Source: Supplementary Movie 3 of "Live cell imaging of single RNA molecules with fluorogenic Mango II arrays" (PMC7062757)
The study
The authors build an array of fluorogenic Mango II RNA aptamers, which light up on binding the dye TO1-Biotin, as a tag for imaging RNA in live and fixed cells. They compare it with the established MS2 system, in which MS2 stem loops in the RNA are bound by a coat protein fused to a fluorescent protein.

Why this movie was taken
It shows the MS2 system, used as the comparison; there is no Mango array in this construct. A HEK293T cell expresses a CFP reporter RNA carrying 24 MS2 stem loops (pHAGE-CMV-CFP-MS2-SLx24) together with tdMCP-EGFP, the coat protein fused to EGFP. The plasmid listed for tdMCP-EGFP includes a nuclear localisation signal. Green is EGFP, whether bound to tagged RNA or unbound; CFP is not shown. Single panel, live widefield imaging, one frame every 2 s, printed clock (min:sec) from 00:00 to 03:18. Scale bar 10 µm.

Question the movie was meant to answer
Where is the tdMCP-EGFP signal in the cell, and how do any distinct spots in it behave over time?

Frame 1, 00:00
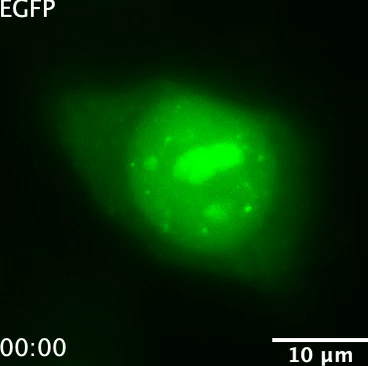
This HEK293T cell is making two partners: a CFP reporter RNA transcribed from the CMV promoter and carrying 24 MS2 stem loops, and tdMCP-EGFP, the coat protein that grips those loops. A fully occupied RNA gathers many EGFPs and should stand out as a spot, which normally would leave its gene, diffuse through the nucleoplasm and exit through nuclear pores for translation. EGFP fluoresces unbound too, so free coat protein forms a background, and its nuclear localisation signal has importins concentrate it in the nucleus. The movie probes where the protein sits and whether its spots wander, as free RNPs would, or stay anchored.

At the start, tdMCP-EGFP fills a nucleus about 15 µm across, while the cytoplasm is much dimmer and shows no clear spots. Inside, it is most concentrated in an irregular body about 7 µm long, probably a nucleolus, where basic localisation signals often hold proteins through rRNA; two fainter, rounded bodies may be smaller nucleoli. That pool need not be reporter RNA. Around a dozen small foci lie scattered in the nucleoplasm, many toward the periphery. They could be transcription sites on transfected plasmids, RNP clusters, or coat-protein aggregates; widefield projection means some might even lie above or below the nucleus. Their motion will help separate these.

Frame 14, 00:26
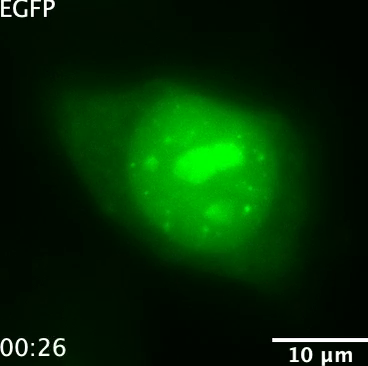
Most of the foci behave as if they are tethered. Over 26 s the brighter ones near the nuclear periphery, including the brightest, beside the smaller body, stay within about 0.2 µm of where they began. Tagged mRNAs in other nuclei diffuse at about 0.02-0.04 µm²/s (PMC6913125, PMC13197786), which would carry a free one more than a micrometre in this time. The foci are therefore probably attached to chromatin, perhaps nascent RNA on transfected plasmids, or are aggregates too bulky to move far. Position alone cannot separate these, and single mRNAs can also pause: about 58% of nuclear Egr1 mRNAs were classed as stationary, in tracks sampled every 30 ms (PMC13197786).

The fainter population is less steady. A hazy patch between the main body and the brightest focus gives way to a sharper spot about 0.5 µm away, clearest at 00:20; it could be a second particle or one that crept there in small steps. The focus between the main body and the nearby smaller one is sharp until about 00:22, then softens in place. Small depth changes could do this, and 2 s sampling could miss or blur fast RNPs.

The putative nucleoli keep their shape and the two smaller ones keep their signal; the main one is too bright on this display for its content to be judged. The cytoplasm shows only a weak, blurred point that stays at its outer edge, so export of tagged RNA is not seen here.

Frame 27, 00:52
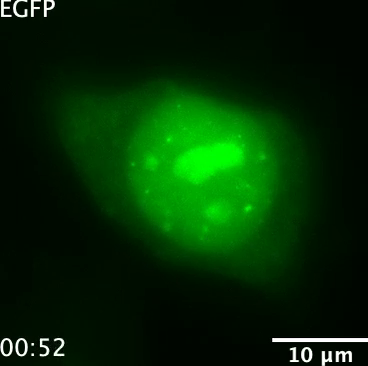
The bright foci still behave as tethered. Over these 26 s the brightest one, the peripheral ones and those on the far side of the main body each shift only about 0.1 µm, several in the same direction, so a small part of that is probably slow drift of the whole nucleus. After nearly a minute, free mRNPs would be expected to have wandered much further.

What changes is how compact individual foci look. The one between the main body and the nearby smaller body fades to a hazy patch by about 00:30, recovers by 00:36 and is at its sharpest around 00:48, all in one place. Conversely, the spot that had sharpened between the main body and the brightest focus blurs within seconds of 00:26 and leaves only faint signal, and the foci on the lower nuclear edge gradually soften. Small axial movements or slight focus drift could sharpen some foci and blur others; nascent RNA building up or leaving is possible, but unproven.

The nucleolus-like bodies hold their shape, and the cytoplasm still shows no distinct spots that could be followed as exported RNA.

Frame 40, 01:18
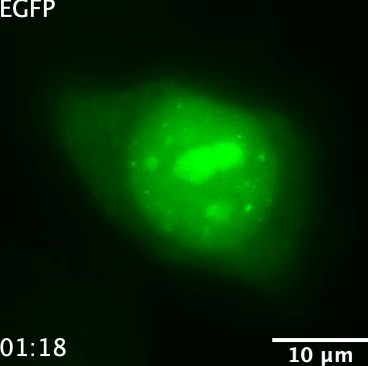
Most foci still hold their places, but several change in sharpness without going anywhere, which points to small movements in depth more than to RNA travelling. The focus between the main body and the nearby smaller one weakens a little after 00:56 but stays compact until 01:14, then within about 4 s is only a haze at the same position. A weak point emerges about 2 µm away around 01:06, and followed frame by frame it creeps about 0.6 µm by 01:18, ending about 1.6 µm from that focus. Both are visible around 01:06-01:14, so this is not one particle hopping from the focus. The foci near the lower nuclear edge also blur further, while faint points near the edge beyond the brightest focus become clearer.

Gain in some places and loss in others fits a slight tilt or axial shift of the nucleus, with foci at different depths. The creeping point is different: it moves further in 12 s than the anchored foci do in 26 s, as a mobile RNP might, although a second nearby particle coming into focus could look similar.

The brightest focus moves no more than about 0.1 µm, and the nucleolus-like bodies keep their shape. Cytoplasmic tdMCP-EGFP remains dim and diffuse, so export of tagged RNA is still not seen.

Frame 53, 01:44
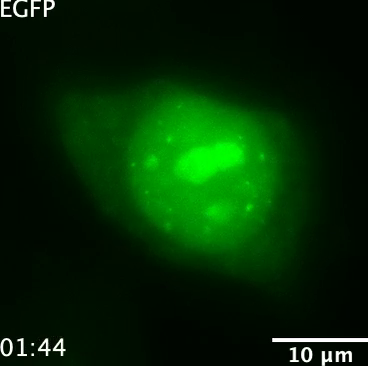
Some foci that blurred earlier regain their sharpness in the same places, so they probably persisted all along and moved slightly in depth. The focus between the main body and the nearby smaller one starts to tighten by about 01:22, is compact by 01:24 and stays so. One of the foci near the lower nuclear edge sharpens later, from about 01:34, but its neighbour about 4 µm along the edge remains a haze. From about 01:40 a faint point between the main body and the brightest focus also becomes clearer. Recovery of some foci but not others favours a small rocking of the nucleus over a uniform focus shift, and weakens the idea that the recovered sites had released their RNA.

One point behaves differently. The weak one that had crept to about 1.6 µm from the first focus is brightest at 01:22, then dims, and by about 01:32 a fainter point lies about 0.5 µm away, back near where it first appeared. It may be a more mobile RNP wandering within a small region, though two separate particles could give the same result.

The brightest focus dims slightly but moves less than 0.1 µm, still consistent with tethering, and a faint point at the nuclear rim beyond it persists. The nucleolus-like bodies keep their shape, and the cytoplasm shows no convincing exported RNA.

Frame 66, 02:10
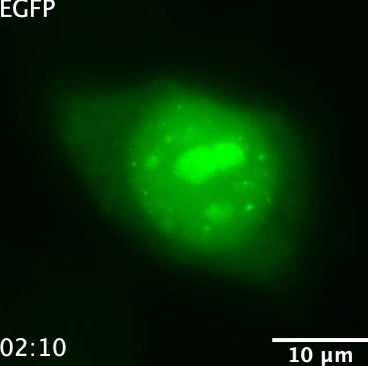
The foci still look anchored, and the nucleus again seems to tilt or shift slightly in depth. The focus between the main body and the nearby smaller one dims briefly at 01:52-01:56, is compact again by 01:58, and softens in place towards 02:10. One focus on the lower nuclear edge fades to a haze after about 01:52, while its neighbour about 4 µm away sharpens from 01:50 and stays compact. The largest gain is the point between the main body and the brightest focus, which brightens from about 01:54 into one of the clearer foci by 02:10 while shifting only about 0.2 µm. Nearby foci changing in opposite ways, without travelling far, fits sites at different depths better than RNA release everywhere, though RNA building up at the brightening site is also possible.

A weak point that appears about 1 µm from the softening focus at 01:58 shifts about 0.5 µm in the next 10 s, further than the anchored foci do in 26 s; it may be a mobile RNP. The point at the nuclear rim also becomes a little clearer.

The brightest focus moves less than 0.1 µm. Two peripheral foci shift about 0.1 µm in opposite directions, which simple sideways drift cannot explain; it probably reflects local chromatin jiggle or slight nuclear deformation. The nucleolus-like bodies keep their shape, and the cytoplasm shows no convincing exported RNA.

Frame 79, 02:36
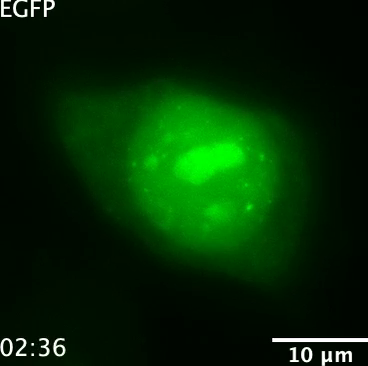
The anchored pattern holds: over 26 s the brightest focus and the focus beyond the far end of the main body stay within about 0.1 µm. A lone focus on the side of the cytoplasmic bulge, between the small rounded body and the lower nuclear edge, stays put and then shifts about 0.2 µm within a few seconds of 02:30, while a small one above the far end of the main body creeps about 0.1 µm the other way. Since their neighbours hold still, neither drift nor rotation of the whole nucleus explains this. Local chromatin jiggle probably does, which favours flexible tethering over complete immobility.

The focus between the main body and that small rounded body stays soft, tightening only partly around 02:26 before blurring to its weakest by 02:36. Its weak companion fades by about 02:14, returns at the same place from 02:24 to 02:32, and is almost gone again by 02:36, so after its earlier shift it probably stays put and moves in depth. Another faint point, beside the small rounded body and about 1 µm away, becomes clear by 02:36; both are visible around 02:30, so it is a separate particle. The focus still sharp on the lower nuclear edge weakens to a haze after about 02:14. The point between the main body and the brightest focus stays compact, within about 0.2 µm.

The nucleolus-like bodies keep their shape, and the cytoplasm shows no convincing exported RNA.

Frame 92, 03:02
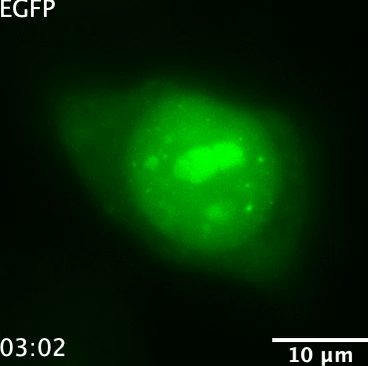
The bright foci continue to behave as tethered structures, with only short, local movements. The brightest focus shifts by about 0.1 µm, while the one beyond the far end of the main body moves about 0.2 µm, mostly by 02:46, then holds nearly still. A freely diffusing mRNP would be expected to keep wandering, so a short step followed by confinement fits chromatin jiggle better. The lone focus on the side of the cytoplasmic bulge also moves about 0.2 µm.

That far-end focus becomes more compact. The hazy focus between the main body and the nearby smaller one tightens partly around 02:52-02:58, then softens by 03:02, again favouring depth changes over RNA release. The point between the main body and the brightest focus stays compact, and the faint one beside the small rounded body strengthens while keeping within about 0.1 µm. Even these fainter points are confined here, so being faint does not mean being free.

The nucleolus-like bodies keep their shape. The nucleoplasm, the smaller bodies and the cytoplasm have all dimmed slowly, by roughly 3-9% since 00:00, which fits bleaching better than protein leaving one compartment for another. No convincing exported RNA appears in the cytoplasm after three minutes; single tagged RNAs could still be too dim or fast to detect. Anchoring alone still cannot distinguish transcription sites from aggregates.

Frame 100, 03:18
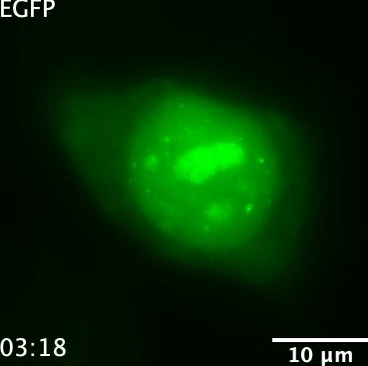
The tagged structures finish the movie as they began, anchored in the nucleus but flickering in and out of focus. The point between the main body and the brightest focus, compact in place for more than a minute and sharp at 03:04, spreads to a haze by 03:08 and stays so. The focus between the main body and the nearby smaller one remains hazy until about 03:12, then is compact at 03:16-03:18 in its old place, while the faint point beside the small rounded body shifts about 0.3 µm and weakens. The focus's repeated recovery again favours small depth changes over RNA release. The first point's loss is less certain: it could have left focus, moved away or dispersed. The brightest and the far-end foci each stay within about 0.1 µm.

Over 198 s, tdMCP-EGFP remains mostly nuclear and enriched in the putative nucleoli, with no convincing exported RNA in the cytoplasm. Its localisation signal probably drives much of this, and unbound protein could hide single RNAs. Without an independent RNA or DNA label, transcription sites and coat-protein aggregates remain indistinguishable.

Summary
This HEK293T cell makes tdMCP-EGFP, which binds MS2 stem loops in a CFP reporter RNA. Bound and free protein both fluoresce, and a nuclear localisation signal probably drives much of the import. Throughout the movie the coat protein fills the nucleus, with most in an irregular body about 7 µm long and less in two rounded ones; all three are probably nucleoli and keep their shape. Nucleoplasm, smaller bodies and cytoplasm dim together by a few per cent, which fits bleaching.

Around a dozen nucleoplasmic foci are visible at 00:00. The brightest stays near its starting place to 03:18, usually moving about 0.1 µm per 26 s, as expected of something tethered. Others blur and recover in place: the focus between the main body and a smaller one is sharp at 00:00, blurs by 00:30, is sharpest near 00:48, a haze at 01:18, back by 01:24, soft from about 02:10 and compact at 03:16. Another, between the main body and the brightest focus, is compact from about 01:54 to 03:04. This favours small depth changes over RNA release. A few fainter points shift about 0.5 µm within 10-15 s, perhaps as mobile RNPs. No convincing exported RNA appears in the dim cytoplasm, only weak points such as a blurred one at its outer edge.

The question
The movie answers this partly. Location is clear: at 00:00, 00:52, 01:44, 02:36 and 03:18 the tdMCP-EGFP signal is mainly nuclear, strongest in the putative nucleoli, with weak, diffuse cytoplasmic signal. The behaviour of the bright foci is also fairly clear: the same frames show several in nearly the same places for 198 s, with short local shifts and changes in sharpness.

Their identity is not answered. Transcription sites, RNP clusters and coat-protein aggregates could all look like this. Nor do the frames show that export fails, because single RNAs could be too dim, too fast or hidden by unbound protein. In other work, accumulating unbound coat protein in the nucleus with a localisation signal limits single-RNA tracking there (PMC6913125).

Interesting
1. The coat protein concentrates in three nucleolus-like bodies, one far brighter than the others. The localisation signal may bind rRNA there, as basic residues do in ribosomal protein L22 (PMC2668802), although thickness or depth could explain the difference. Nucleolar identity is likely; the cause is a guess. Co-stain fibrillarin, and express tdMCP-EGFP without reporter RNA or without its localisation signal.

2. Foci move independently: one on the side of the cytoplasmic bulge shifts about 0.2 µm near 02:30, and one beyond the far end of the main body shifts about 0.2 µm the opposite way by 02:46, while the brightest holds within about 0.1 µm. This suggests local chromatin motion; confidence is moderate, given widefield projection. Track foci in 3D with a DNA-locus label, and combine plasmid DNA FISH with a transcription inhibitor to test whether they are transcription sites.

3. Two foci near the lower nuclear edge, distinct at 00:00, fade, recover at different times (one about 01:34-01:50, the other about 01:50-02:10) and are only haze at 02:36 and 03:18. Recovery argues for depth changes, with bleaching adding to the final loss; a transcription burst ending is possible, with low confidence. Fast z-stacks and smFISH against the reporter would help, the latter also testing for undetected cytoplasmic RNA.

